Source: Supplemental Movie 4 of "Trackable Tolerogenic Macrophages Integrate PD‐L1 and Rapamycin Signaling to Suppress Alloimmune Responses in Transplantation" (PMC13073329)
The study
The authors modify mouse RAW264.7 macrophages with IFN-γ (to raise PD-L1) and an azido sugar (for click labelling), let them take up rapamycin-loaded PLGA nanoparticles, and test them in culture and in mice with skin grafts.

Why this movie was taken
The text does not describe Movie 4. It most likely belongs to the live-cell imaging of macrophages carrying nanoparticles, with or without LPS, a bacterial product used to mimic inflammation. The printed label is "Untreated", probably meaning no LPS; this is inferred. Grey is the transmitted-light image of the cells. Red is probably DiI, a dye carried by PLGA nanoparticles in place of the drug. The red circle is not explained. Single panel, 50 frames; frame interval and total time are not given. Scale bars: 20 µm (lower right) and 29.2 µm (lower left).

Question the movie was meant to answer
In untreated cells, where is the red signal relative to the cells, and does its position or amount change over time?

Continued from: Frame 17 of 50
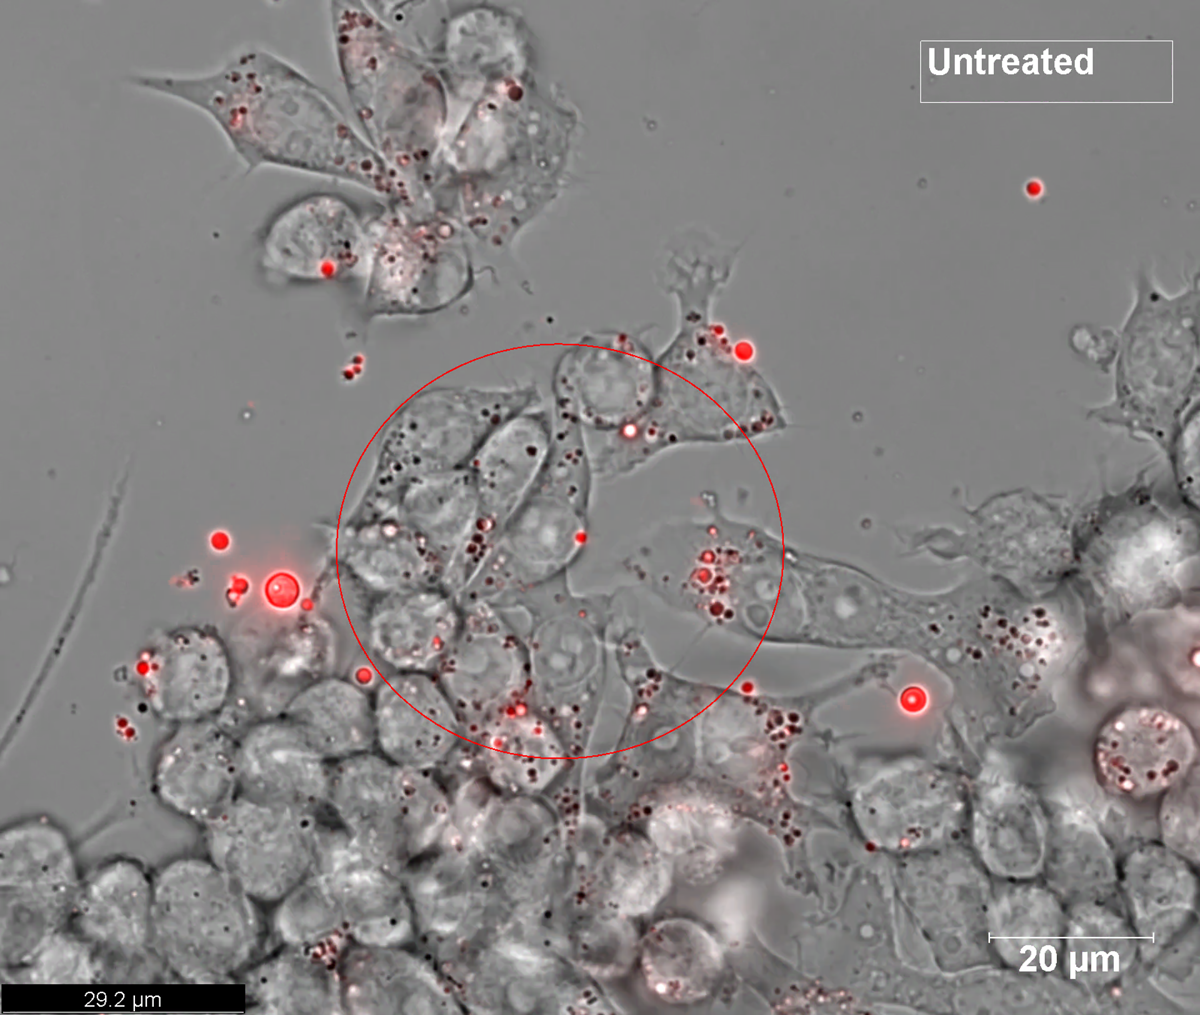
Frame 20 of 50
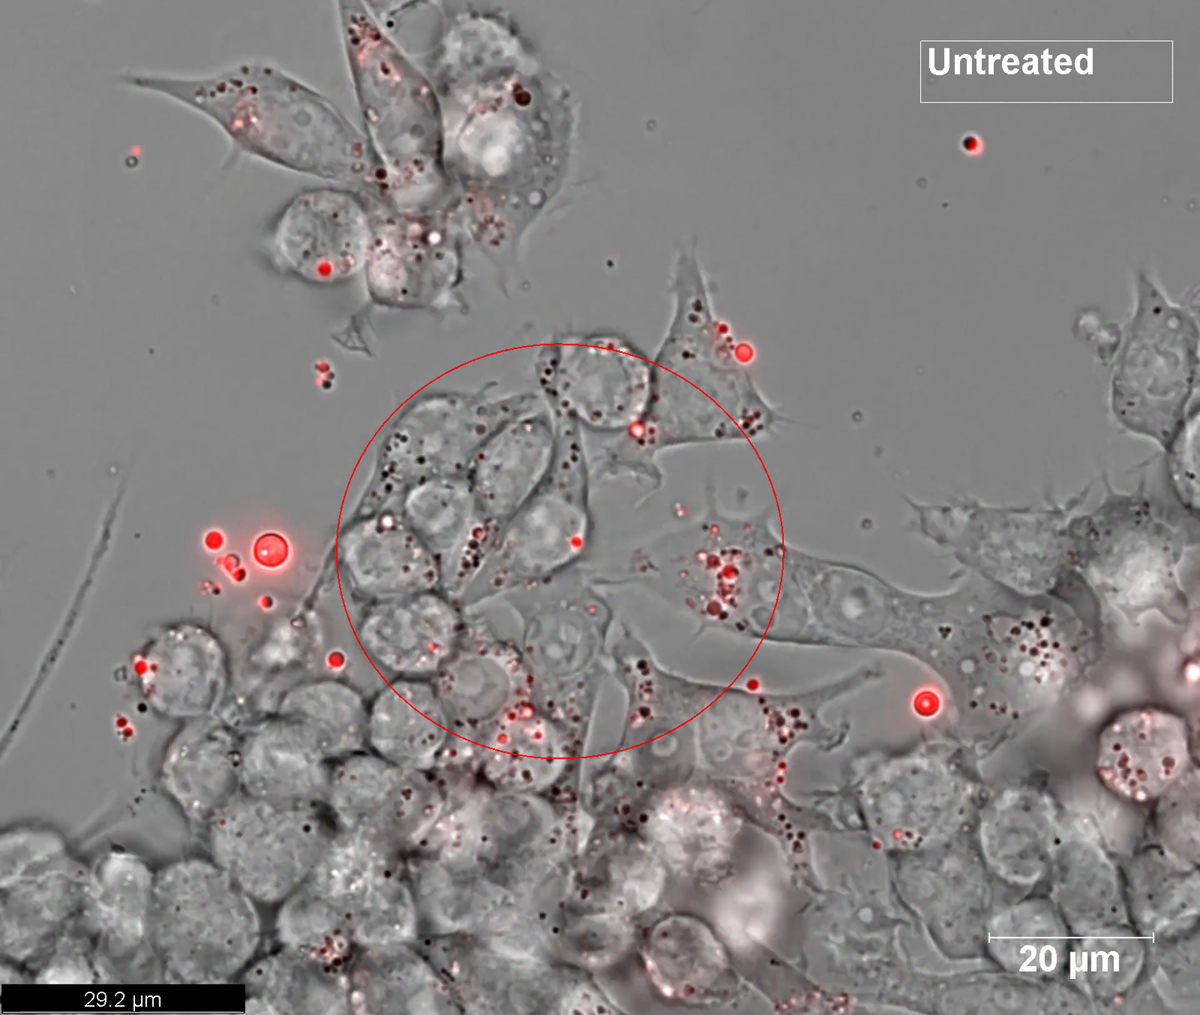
The macrophages retract sheets they had just spread, without securing the particles they contact. From frame 18, the triangular cell pulls back the thin sheet near its rounded neighbour to a small ruffled remnant, and the fan on its process narrows to a point. The DiI-positive sphere that sheet overlapped stays at the junction between the two cells, so engulfment by the sheet now looks unlikely.

The isolated extracellular sphere moves about 4 µm to the elongated cell's edge by frame 19, then shifts back slightly with no visible cup. Contact alone does not trigger visible uptake here. The largest sphere drifts farther into the medium in the last step.

In the separate group, the lobed cell re-rounds, its margin again enclosing a nearly stationary sphere; a sphere stuck above or below the cell would also fit. A neighbour extends a small fan, but the nearby clump remains free. The loaded cell at the elongated cell's far end withdraws its lower lobe while its granules spread slightly, probably by local cytoskeletal transport, without clear loss.

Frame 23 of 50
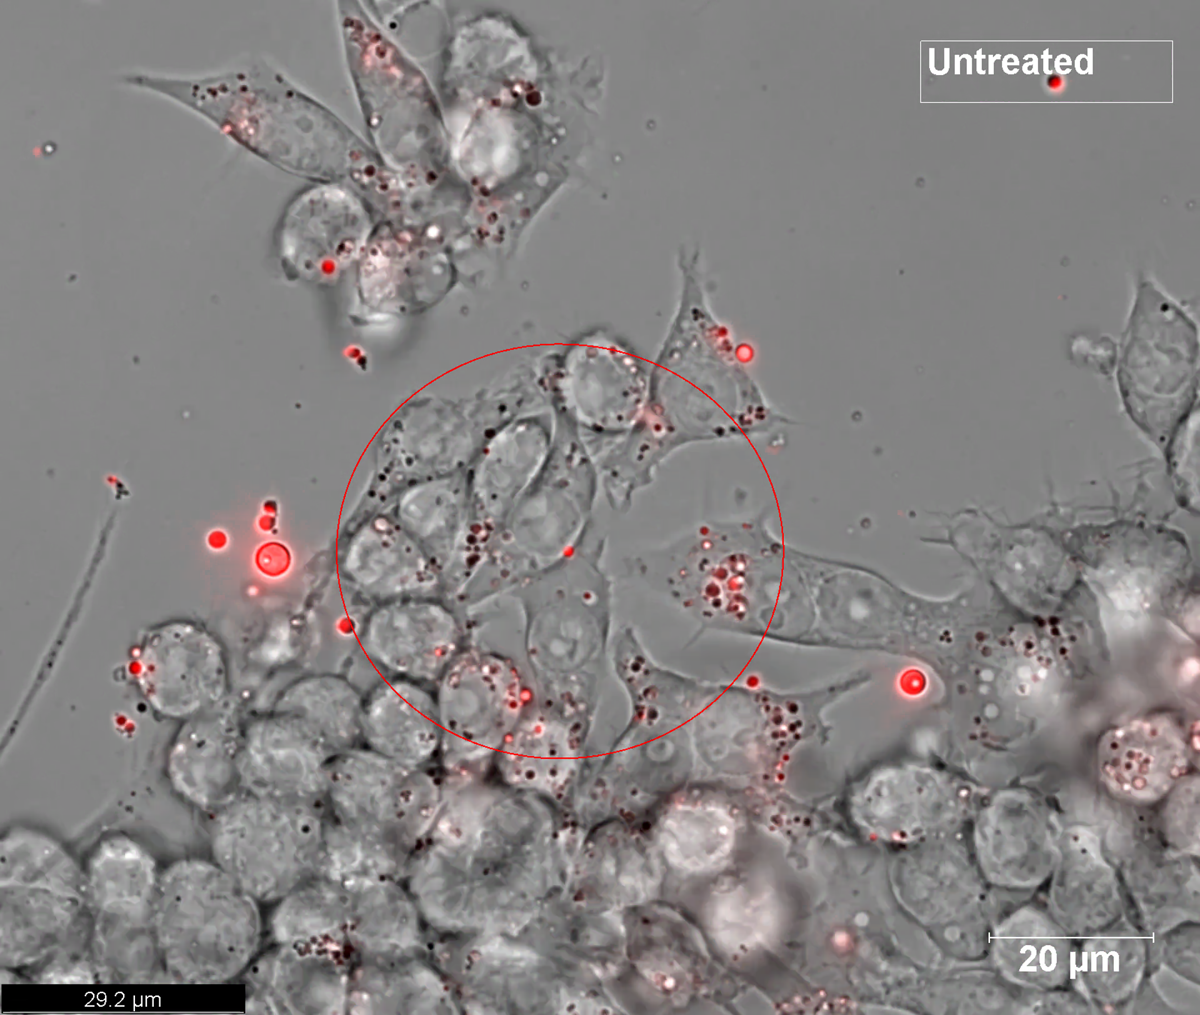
The macrophages switch between spreading and rounding while their cargo moves only locally. The ruffled cell facing the isolated extracellular DiI-positive sphere draws in its edge and takes a compact, sharp outline by frames 22–23, probably through weaker adhesion and higher cortical tension. The sphere shifts about 3 µm along the elongated cell's concave margin, with no visible cup. Nearby, a spread cell replaces its broad lobe with long filopodia, as in environmental sampling.

The loaded cell at the elongated cell's far end now shows several clear vacuoles, about 2 µm wide, and its granules gather to one side. Macropinocytosis or endosome swelling could produce these vacuoles, but they may simply have come into focus as the cell flattened.

The triangular cell re-extends its sheet, while the junctional sphere shifts about 2 µm and blurs in frame 23. It has probably moved vertically; uptake remains possible but unproven. Another DiI-positive particle travels about 4 µm along the cluster edge. Granules inside cells show no clear loss.

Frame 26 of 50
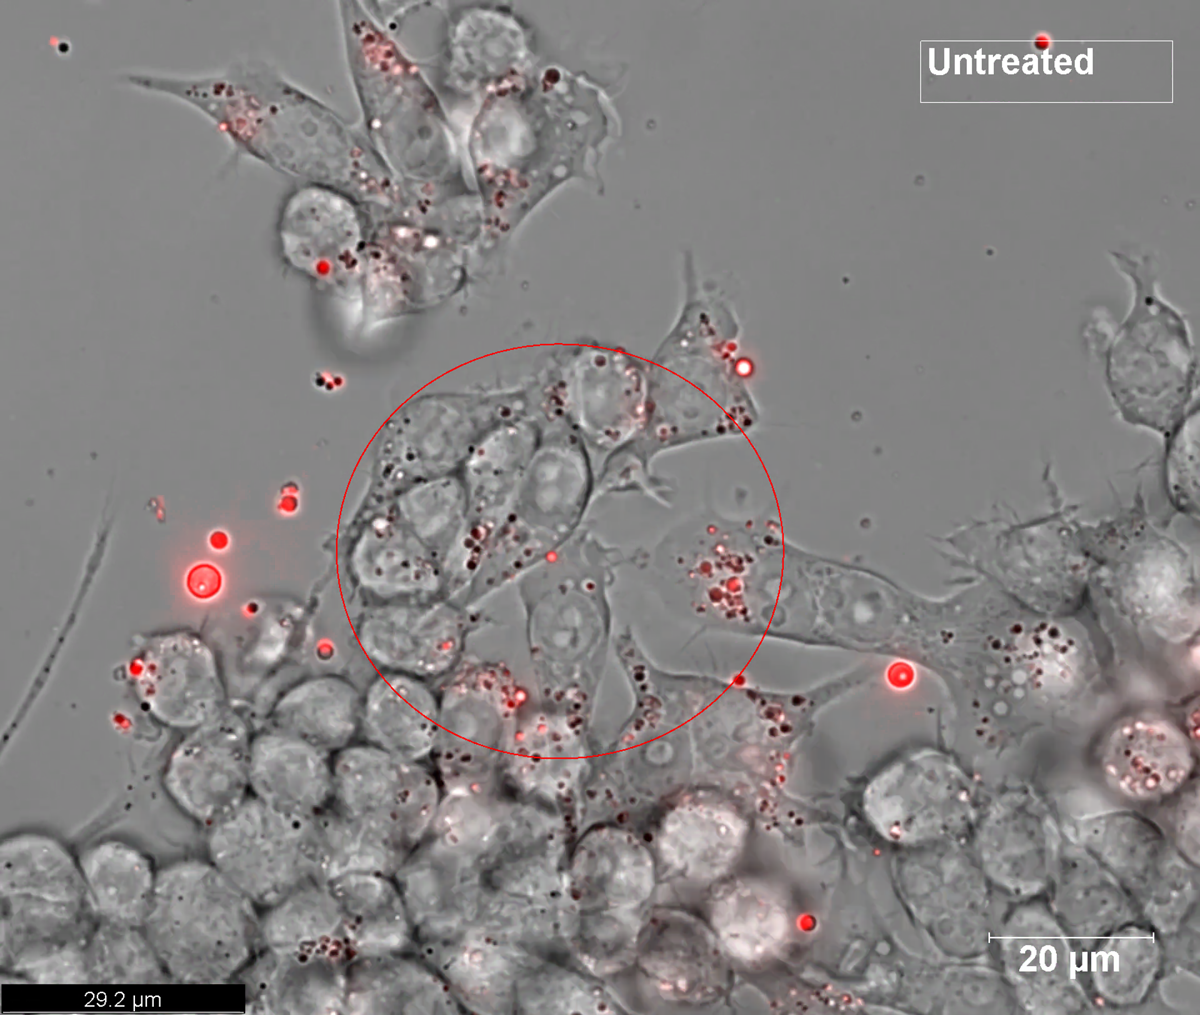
The macrophages reposition cargo inside their cytoplasm as they change shape, while particles outside follow independent paths. A loaded cell at the front of the pile loses its rounded outline by frame 24, and its DiI-positive granules go from scattered to an arc along one side of the nucleus, probably by local cytoskeletal transport as the cell flattens. The vacuolated cell keeps its clear vacuoles and its granules stay gathered, making a passing focus effect less likely.

The triangular cell pulls in one corner by about 4 µm and turns its sheet into a forked tip. The sphere at its opposite edge shifts about 2 µm with nearby granules, suggesting attachment. The blurred junctional signal does not sharpen again. It stays as a lumpy, diffuse patch along the flattening neighbour that still holds roughly half or more of the sphere's light. The sphere has probably moved in depth, over or into a cell. Dye spreading into nearby vesicles and membranes is also possible, although DiI in PLGA particles was stable in lipid-containing media in other work (PMC8399891).

The largest sphere wanders about 9 µm while a smaller one beside it stays still, so the latter is probably adhered to the substrate. Over the pile, a blurred particle sharpens in frame 24 and then barely moves, more consistent with settling into focus than release.

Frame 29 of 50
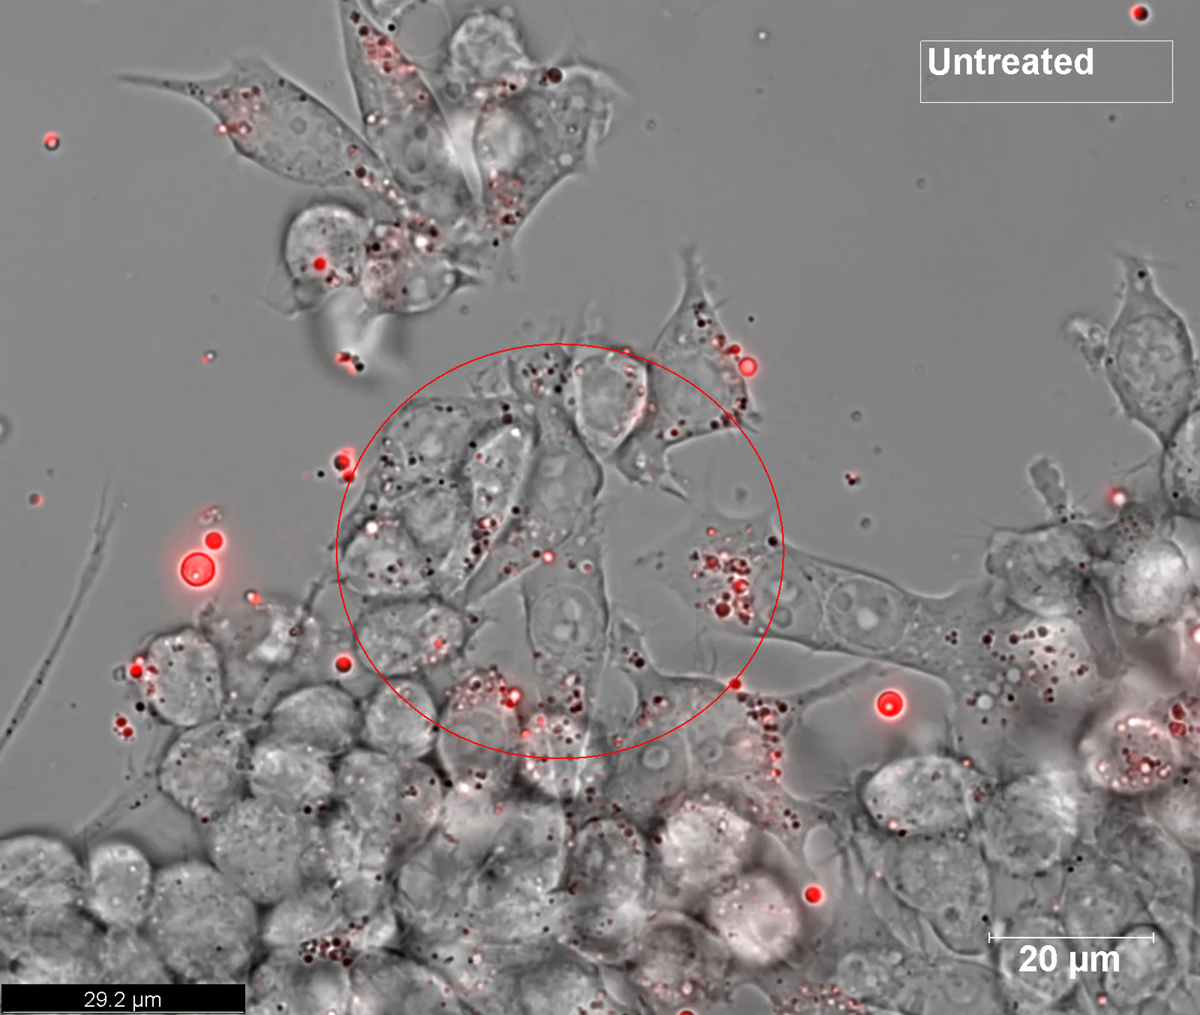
The macrophages keep redistributing internal cargo as they remodel, while contact with particles outside still does not lead to visible uptake. The vacuolated cell spreads its gathered granules back toward the elongated cell by frames 28–29, so their clustering was reversible, probably through local transport and flattening. Its clear vacuoles persist.

The neighbour with long filopodia withdraws most of them by frame 28, becoming compact with one ruffled process, so its sampling posture was temporary. Inside the cluster, a cell with prominent nucleoli loses its rounded outline and lengthens while the one beside it narrows, suggesting remodelled contacts.

The isolated extracellular sphere leaves the elongated cell's edge by about 4 µm, showing that their contact was weak. A DiI-positive clump travels about 7 µm to the cluster margin, mostly by frame 27, and stays there; adhesion is likely, but no cup is visible. Granules inside cells show no clear loss.

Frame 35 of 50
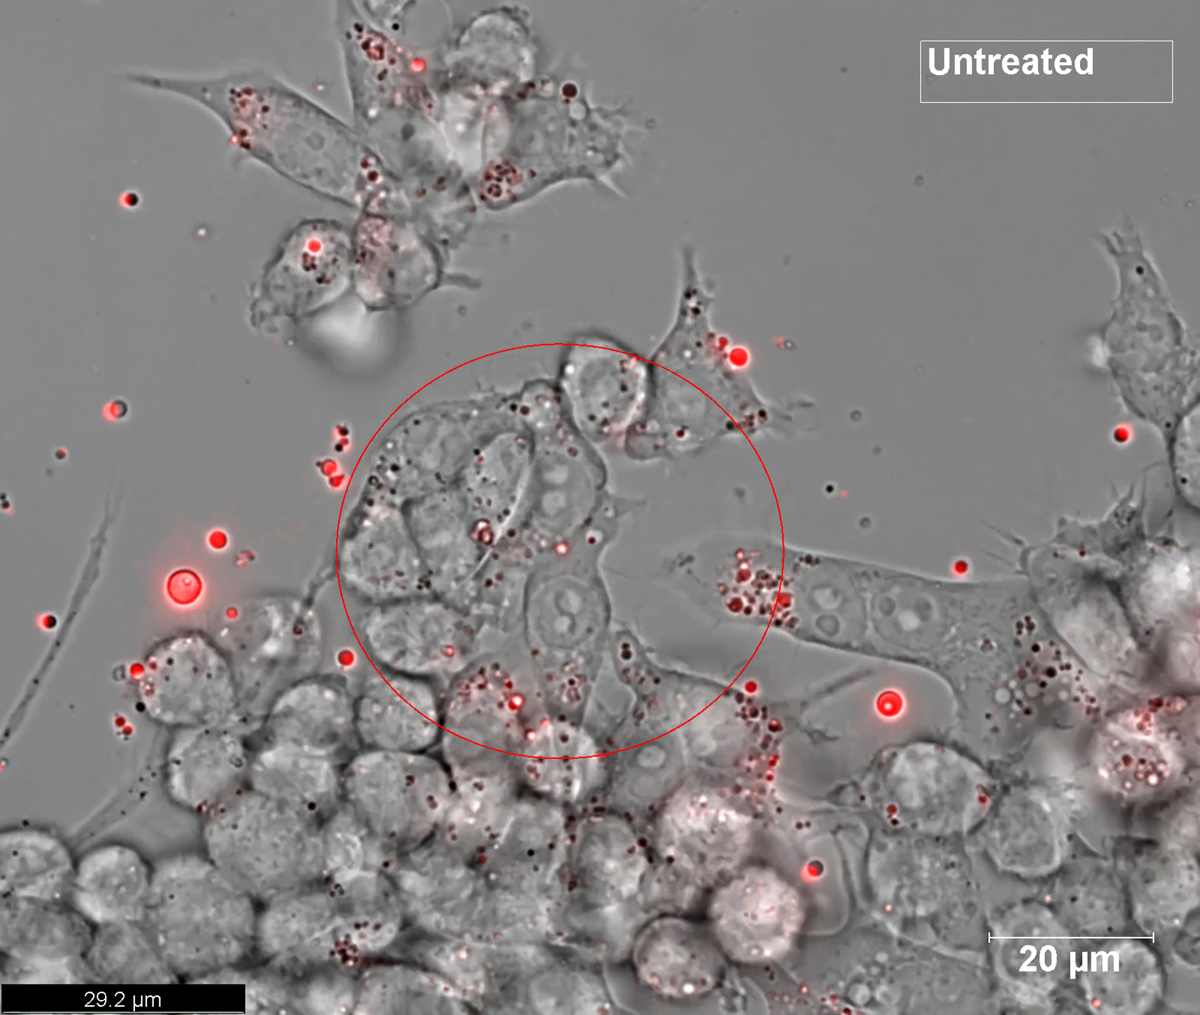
The elongated macrophage's slow body movement speeds up. Its leading nucleus had already crept about 9 µm by frame 29; over frames 30–35 it moves about 5 µm more, and the packed DiI-positive granules follow by about 3 µm, leaving a thin lamella behind. Actomyosin contraction probably pulls nuclei and cargo along. This qualifies my earlier view that carriage is uncoupled from shape: edge ruffling leaves cargo behind, but body movement carries it, with some lag.

A DiI-positive particle reaches this cell's outer edge by frame 31 and wanders along it through frame 35, with no visible cup; the isolated sphere in its concave side stays still. A smaller particle behaves differently. It sits at the outer margin of the rounded cell below in frame 30, slides about 5 µm along the rim, and by frame 35 lies within the outline beside dark granules. This is the best candidate for capture so far, but no cup is visible and overlap in depth would look the same.

In the vacuolated region, granules regroup along the neighbouring cell's border while the vacuoles persist. In the separate group, the lobed cell spreads again with its sphere inside its outline, now beside small dark granules, so an internal position is somewhat likelier. Loaded cells show no clear loss.

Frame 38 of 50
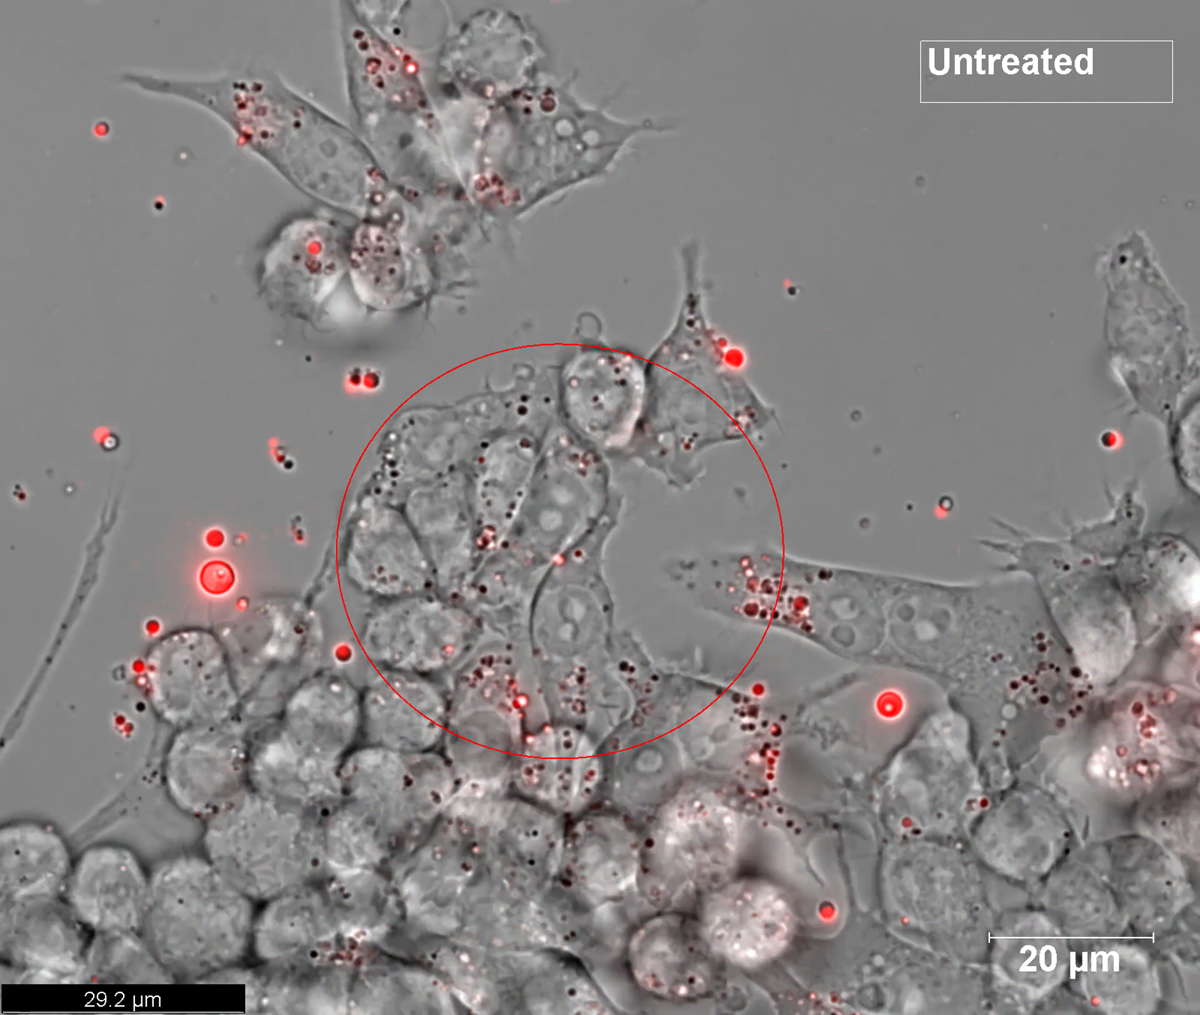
The elongated macrophage keeps shifting its body, and its cargo comes along. Its two apparent nuclei and packed DiI-positive granules move about 2 µm further from the thin lamella, leaving a few specks behind, which supports contraction pulling nuclei and vesicles together. At its far end the granules loosen, and fewer clear vacuoles are visible, through shrinkage, flattening or focus.

Below it, a rounded macrophage changes shape mostly between frames 36 and 37, pushing a broad, blunt protrusion about 5 µm toward the elongated cell. This passes close to the isolated DiI-positive sphere, which does not move, so proximity again brings no visible capture. The small particle I suggested this cell might have captured stays at its side corner throughout, so it is at least firmly held. The particle wandering along the elongated cell's outer edge drifts about 7 µm away by frame 38, showing that contact was weak.

In the separate group, the lobed cell rounds again with its sphere and dark granules still inside its outline, making an internal position likelier, while a neighbour draws its ruffled end into a long point. Loaded cells show no clear loss.

